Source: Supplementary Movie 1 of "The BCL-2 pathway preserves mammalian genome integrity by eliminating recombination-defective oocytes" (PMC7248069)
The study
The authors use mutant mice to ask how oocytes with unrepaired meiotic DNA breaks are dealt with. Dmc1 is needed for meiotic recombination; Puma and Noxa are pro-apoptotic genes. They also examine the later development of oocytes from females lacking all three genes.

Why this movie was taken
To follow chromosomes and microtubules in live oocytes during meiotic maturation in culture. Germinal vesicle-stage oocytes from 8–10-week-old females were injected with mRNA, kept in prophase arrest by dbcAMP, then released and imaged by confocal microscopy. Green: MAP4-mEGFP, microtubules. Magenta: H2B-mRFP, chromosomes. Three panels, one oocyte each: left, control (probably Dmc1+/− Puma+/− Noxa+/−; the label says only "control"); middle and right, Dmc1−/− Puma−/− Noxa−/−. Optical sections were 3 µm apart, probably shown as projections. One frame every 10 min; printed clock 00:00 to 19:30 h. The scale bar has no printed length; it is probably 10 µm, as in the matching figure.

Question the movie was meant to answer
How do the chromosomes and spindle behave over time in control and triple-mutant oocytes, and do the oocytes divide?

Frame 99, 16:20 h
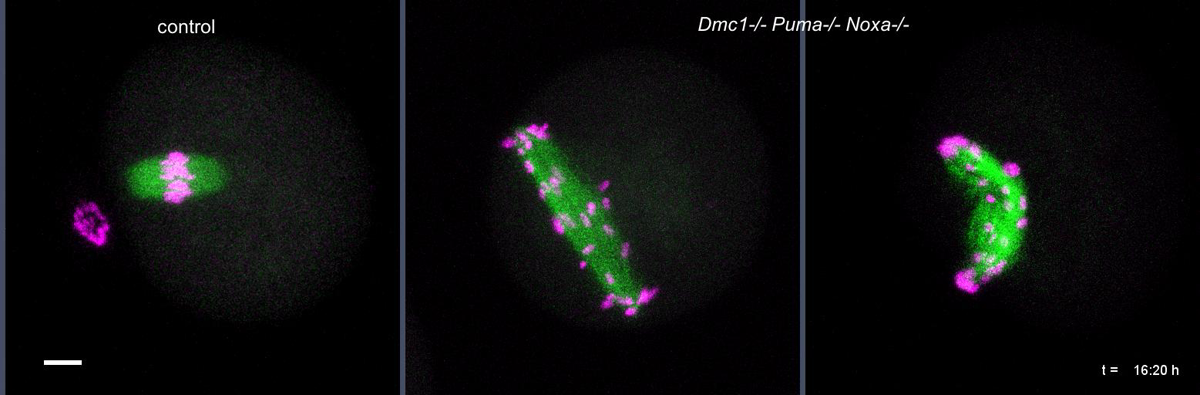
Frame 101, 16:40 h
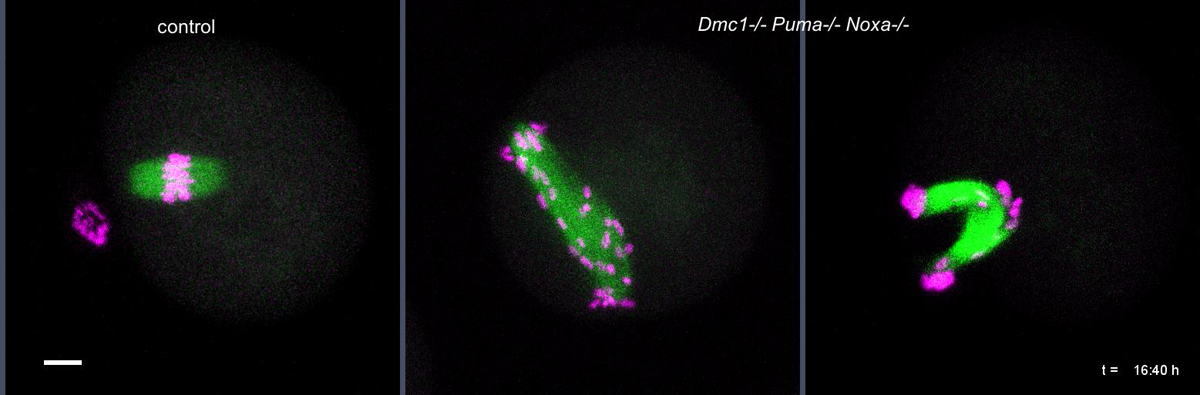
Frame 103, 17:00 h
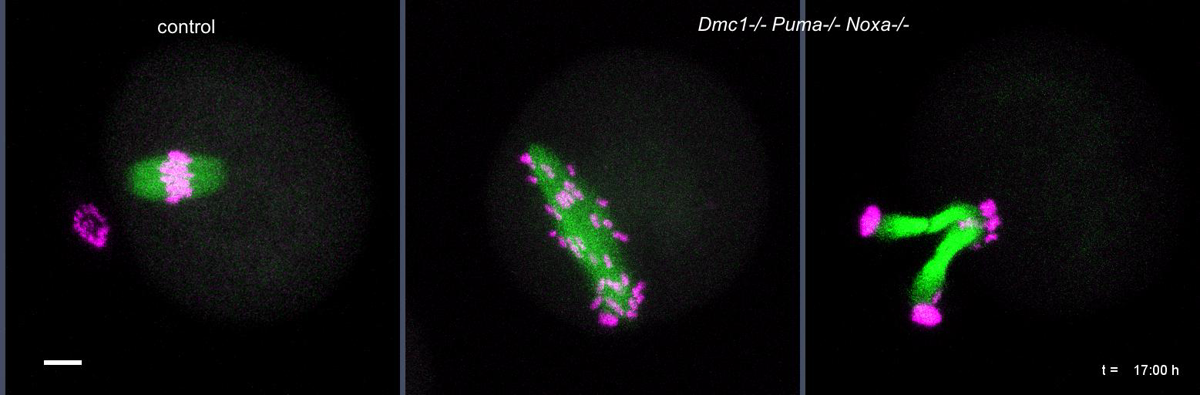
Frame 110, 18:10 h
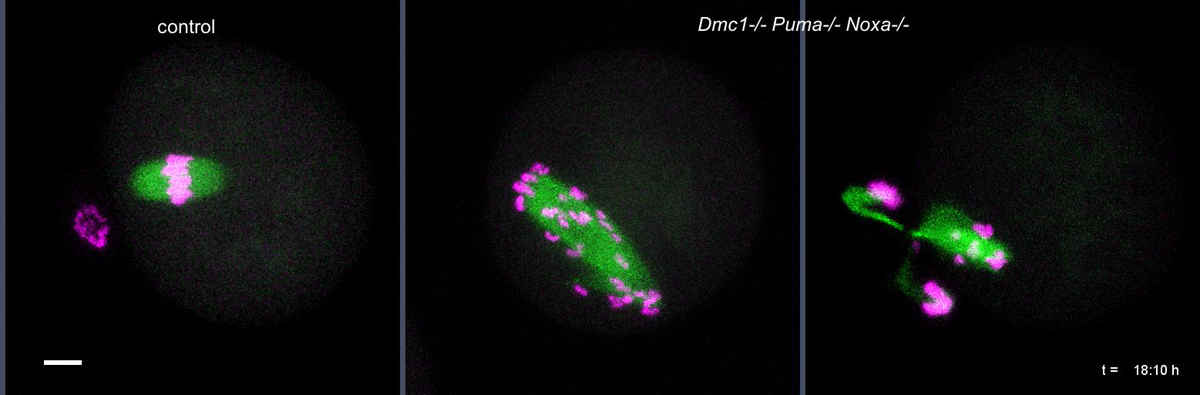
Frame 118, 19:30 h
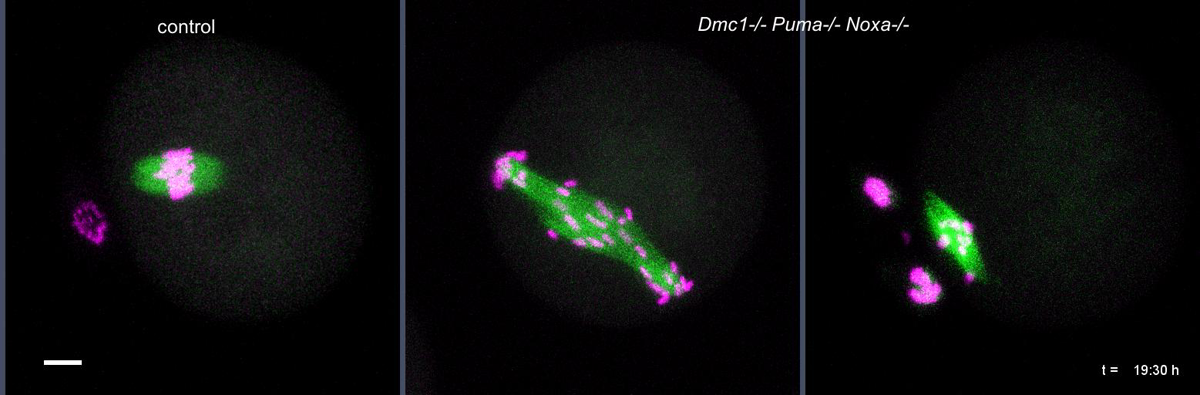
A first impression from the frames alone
Inside-out first division: both original poles are expelled and the spindle middle is kept. Frames: both polar chromosome masses end outside the main cytoplasm while the set at the bend stays inside. The area between the arms has no diffuse MAP4 by 16:40, before the arms narrow. Normally one pole leaves and the other stays, as in the control. Inference: the cortex may follow chromatin carried by both poles, since chromatin is known to induce cortical polarization in mouse eggs through Ran. Two protrusions or one forked polar body would follow.

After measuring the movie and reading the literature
Both spindle ends expelled; the middle stays
In one mutant mouse oocyte, the only one of the two shown that divided, the first division pushed out the chromosome clusters at both ends of the spindle and kept a third cluster from its middle, whereas the normal oocyte expelled one end and kept the other.

A mouse oocyte normally sends one end of its first spindle into a small polar body and keeps the other. In one oocyte lacking Dmc1, Puma and Noxa, where chromosomes enter division unpaired, both ends left and the middle stayed. That is 1 of the 2 mutants shown and the only one that divided; the control did not do it.

The event is in the pixels. Both end masses can be followed from 16:00 to 19:30. From 16:50 their centres lie outside the projected outline, 1.21 and 1.30 radii by one fit and about 1.1 by a more cautious one, while the bend of the spindle stays inside. The control measured this way has one mass out and one in. A z-projection cannot hide a mass that lies beyond the outermost edge. The gap between the arms is real: MAP4 there falls from 17 at 16:20 to background at 16:40, with H2B haze gone by about 17:00, and the same measure finds the cleft beside the control's polar body. A dark gap then crosses each arm, as if each were its own anaphase midzone.

The cause is not shown. Membrane, actin and Ran were not labelled. The long spindle lies along the cortex before anaphase, then its middle bends sharply inward at 16:20. Normal second anaphase starts similarly, with an ingression between two protrusions, but one protrusion collapses. I infer that a third chromosome mass, with a midzone on each side, let both ends leave here. Three results limit this. The lower mass is locally outside as early as the bend appears, so I cannot say whether furrow or pole led. Both ends first move inward in projection. Late signal between the expelled masses is faint but above background, so one forked polar body is not excluded.

The paper prints this cell in Fig. 3a and reports tripolar anaphase in 71% of mutants that extruded a polar body. In the passages read, it does not say which masses leave; Supplementary Fig. 3 does not plot it. Its metaphase II counts average 17.9 chromosome equivalents against 20, not a significant loss, so this cell may not stand for the rest. What is left as new is one clear two-out, one-in division, already displayed but described only as tripolar. Rescoring the authors' existing movies for spindle angle and number of masses expelled would test it.

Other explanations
1. Projection artefact: an 'expelled' mass is really inside, above or below. FOR: 21 sections x 3 um = 60 um, less than the whole cell; the most cautious fit puts the masses only 1.05-1.10 radii out at frame 110. AGAINST: in every fit from frame 102 both centres are outside; the ring round each mass is nearly free of diffuse MAP4 (0-0.12 at frames 102-106). Probability 0.03.

2. One forked polar body rather than two. FOR: necks about 17 px apart or less at frames 107-108; late signal between the masses is faint but above background (MAP4 0.4-3, H2B 2-5, frames 112-118), with a small H2B fragment there. AGAINST: cleft at background at frames 103-104; separate gaps on the two arms. Unresolved, about 0.4.

3. A true three-pole spindle before anaphase, with the bend as third pole. FOR: the authors' word is tripolar; a third pole could hide in depth. AGAINST: two ends and a broad middle up to 16:10; only two arms form. Probability 0.15.

4. Rupture, degeneration or light damage. FOR: after 16 h of imaging; H2B total dips from 501 to 411 at frame 103, probably overlap and saturation. AGAINST: total returns to 499, the cell re-rounds, a compact spindle forms, and the authors saw tripolar anaphase in 71% of mutants that extruded. Probability 0.04.

5. Pole-led exit, with the bend a passive result. FOR: the lower mass is locally outside by frames 99-100, before the cleft is clear. AGAINST: the upper mass is still surrounded when the spindle is already sharply bent. About 0.3 as the leading force; cannot be separated from ingression here.

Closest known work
Nearest outside the source: PMC8448345 (opened, passages), normal mouse anaphase II. The cortex facing the central spindle invaginates and a protrusion forms over each chromatid cluster; one collapses and one set leaves. Its model has an unstable parallel state, which the authors say cannot be observed in vivo, where both clusters escape the cortical attraction. Same: parallel spindle, central ingression, two ends competing. Left as new: meiosis I, a third chromosome mass at the middle, and both ends leaving, in one cell.

PMC7248069 (source, opened): same cell, called tripolar anaphase; which masses leave is not stated in the passages read.

PMC2746308 (opened, passages): activated eggs extrude two polar bodies synchronously after sperm chromatin builds a second spindle. Different: two spindles.

PMC7341875 (opened, passages): long spindles after Nampt or Mos depletion give deep one-sided furrows near the midzone. Different: one large polar body.

PMC3179692 and PMC6168559 (opened, passages): chromatin-induced cap, protrusion and midzone furrow; single polar body.

PMC7162913 (opened, passages): all egg chromosomes can enter one second polar body.

PMC4412107 (abstract only): worm univalents lag and are preferentially lost to the polar body; here the middle set is kept.

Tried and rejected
Claim that the cleft opens before either pole exits: dropped, because the lower mass has no surrounding diffuse cytoplasm at frames 99-100. Mean signal in the whole triangle between the arms did not show an empty cleft (12.3 at frame 101), because spindle glare dominates; the pole-to-pole line was used, with a control that does detect a known cleft. Counting each mass's chromosomes failed: they merge and saturate. Metaphase II counts gave no significant loss. The circle fit for the middle mutant is unreliable (frame 100 gave r/R 1.29, most other frames 0.8-1.1) and was not used. Movie 2, 8 frames viewed, could not give a first-polar-body count. Ten searches of open PMC titles and abstracts found no matching case; my last query was not run.

